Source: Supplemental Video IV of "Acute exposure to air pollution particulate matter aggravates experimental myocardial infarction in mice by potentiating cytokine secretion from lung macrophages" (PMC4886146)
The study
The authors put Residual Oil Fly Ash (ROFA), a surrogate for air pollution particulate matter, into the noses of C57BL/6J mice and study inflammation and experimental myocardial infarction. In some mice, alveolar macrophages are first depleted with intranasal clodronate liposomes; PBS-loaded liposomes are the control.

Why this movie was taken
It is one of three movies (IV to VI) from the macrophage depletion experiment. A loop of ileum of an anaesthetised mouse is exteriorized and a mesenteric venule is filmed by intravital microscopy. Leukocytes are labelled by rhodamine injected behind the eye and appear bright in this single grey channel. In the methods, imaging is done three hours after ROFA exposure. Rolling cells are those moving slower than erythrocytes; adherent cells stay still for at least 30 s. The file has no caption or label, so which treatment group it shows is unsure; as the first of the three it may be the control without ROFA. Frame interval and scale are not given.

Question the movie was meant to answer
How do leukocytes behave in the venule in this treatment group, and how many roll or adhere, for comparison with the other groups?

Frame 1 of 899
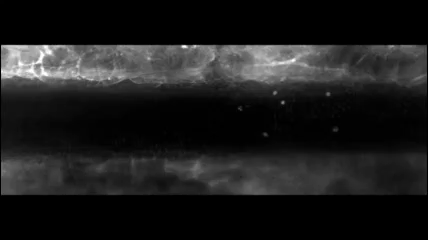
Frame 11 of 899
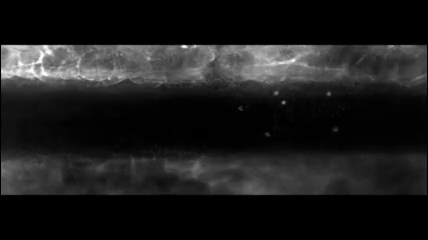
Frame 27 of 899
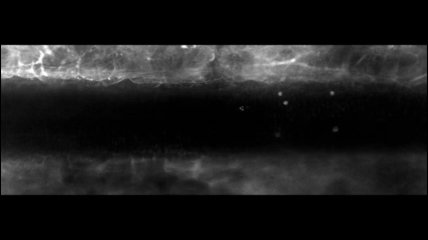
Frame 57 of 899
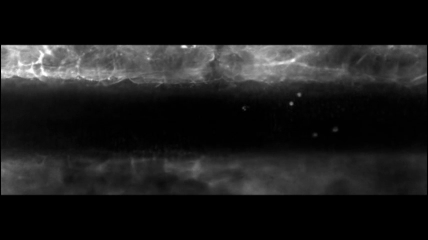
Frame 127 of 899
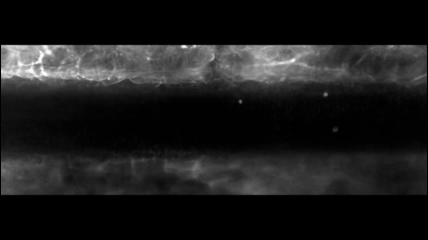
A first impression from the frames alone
Three rollers are lost at nearly the same place, level with the fixed cell. Seen: the farthest upper-wall cell (last seen about frame 27, gone by 52), the former leading pair member (last seen about 175, gone by 180) and the bright late roller (last seen about 743, gone by 751) each crept to within about one cell diameter of the same axial position and then vanished, well short of the edge of view. A fourth cell crept past this point and made its long slip about three diameters farther on, between 564 and 577. Known: rolling needs enough selectin under suitable shear. Inference: the endothelium may have a fixed downstream boundary here, such as the end of a selectin-rich patch, a step in shear at a hidden side branch, or a change in wall geometry that also takes cells out of focus. The notes treat each loss as chance failure of that cell's bonds and miss that the place repeats. Three events is few, and slow passage in this lane makes loss here more likely anyway.

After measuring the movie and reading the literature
Three rolling cells let go at one spot
In one mouse venule, three of the four slowly rolling white blood cells that reached one spot along the upper wall let go within about one pixel of each other, but the fourth rolled past, and so few cells cannot show whether the spot itself is special.

The deciding test cannot be run here: more cells reaching the same spot, or a label for the endothelium. What follows rests on 4 cells in one vessel.

Leukocytes roll on a venule wall through short-lived selectin bonds and are swept off when too few hold. Of 4 upper-lane rollers that reached x about 330-337, 3 were lost, last seen bright at x=332.8, 333.6 and 333.5, a spread far below a cell diameter. The file repeats each image about six times, so each loss falls within one real image. The image does not drift. The cells go from near-full brightness to gone or a dim ghost, which is sudden departure, not slow defocus. Whether they rejoined the wall out of view is unknown.

A fixed boundary does not fit. The fourth cell crossed the point without faltering, crept on to x=349 and jumped 53 pixels. Six of nine upper-half losses were elsewhere. Two losses and a slip lie near x=293, which the first reader missed, but cells dwell longest there.

How surprising is the triple? Within the chosen lane P is 0.002-0.007. I then left site and lane free. For nine losses P is 0.011-0.084, for eleven 0.017-0.135, and under constant hazard 0.001-0.004. Against the idea, a 5-pixel tolerance gives 0.18-0.45, triples ignoring lane 0.06-0.14, and close pairs 0.13-0.31; the pair test has only 33% power for such a cluster. The evidence is suggestive, not decisive.

The cause is untested. The wall begins a mild outward bulge here, but widening should favour rolling, and expansions gather adherent leukocytes (PMC6008471). A selectin-poor spot is possible: cells on printed selectin lines detach and reattach (PMC3110418). What would be new is only a repeated, leaky release point in a living venule. Video V, another vessel, showed no significant clustering.

In what I read and viewed, the paper does not map detachment. It does disagree with itself about this film. The video legend says Video IV is saline with PBS liposomes and VI is clodronate plus ROFA. Fig 6h shows Video IV's vessel as ROFA + clodronate and Video VI's as saline + PBS. My first report gave only the figure's label; the treatment must be called unresolved.

Most likely this is stochastic release with a striking coincidence; a leaky weak spot remains about one in four. Minutes of filming this segment with endothelial P-selectin labelled would decide.

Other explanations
1. Fixed but leaky local weak spot (selectin-poor cell, end of patch, junction or bump): about 30%. For: 3 of 4 lost within 0.8 px. Against: C passes and creeps on 15 px; the second site near x=293 lies where cells dwell longest, so it adds little; no endothelial label. An absolute boundary is excluded by C.
2. Wall shape or flow: about 10%. For: wall edge moves from y=94 at x=320 to 87 at x=380, lumen 59 to 67 px, back to 59 at x=410. Against: widening should lower shear and favour rolling; no side branch seen; the edge is a threshold through haze.
3. Focus change or leaving the plane: about 3%. Against: abrupt loss; C stays bright. A modest dip in the last image is seen in all three.
4. Codec or frame-repeat artefact: about 1%. It shifts dates only; losses persist through later keyframes.
5. Effect of the fixed cell, 37 px away across the vessel: about 1%; not tested.

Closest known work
Nearest opened: PMC3110418 (by keyword): HL60 cells rolling along edges of printed P-selectin lines detach and reattach downstream. Same: release linked to a selectin pattern. Differs: artificial, known pattern, inclined edges. Left as new: only a possible repeated release point in a living venule, 3 of 4 cells. PMC6008471 (by keyword): leukocytes adhere after vessel expansions; fixed sites, but adhesion, the opposite outcome. PMC4396399 (by keyword): P-selectin mobilisation and rolling; no match for patchiness words. Abstract only: PMC4928115 (tether break gives a forward microjump), PMC8437435 (hotspots for transmigration). Memory leads, not tested: Damiano et al. 1996; Kim and Sarelius. Searches were few and cover open papers only.

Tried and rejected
Drift, gradual defocus, frame repeats and codec ghosts. Visible side branch. Sharp boundary (C crosses). Second site as independent proof (dwell highest there). Own-track shuffle P 0.004, set aside because it tests only the chosen trio. Clustering in Video V (none found). My earlier guess of corrected P 0.05-0.15, replaced by a check. My earlier treatment label, replaced by the conflict.

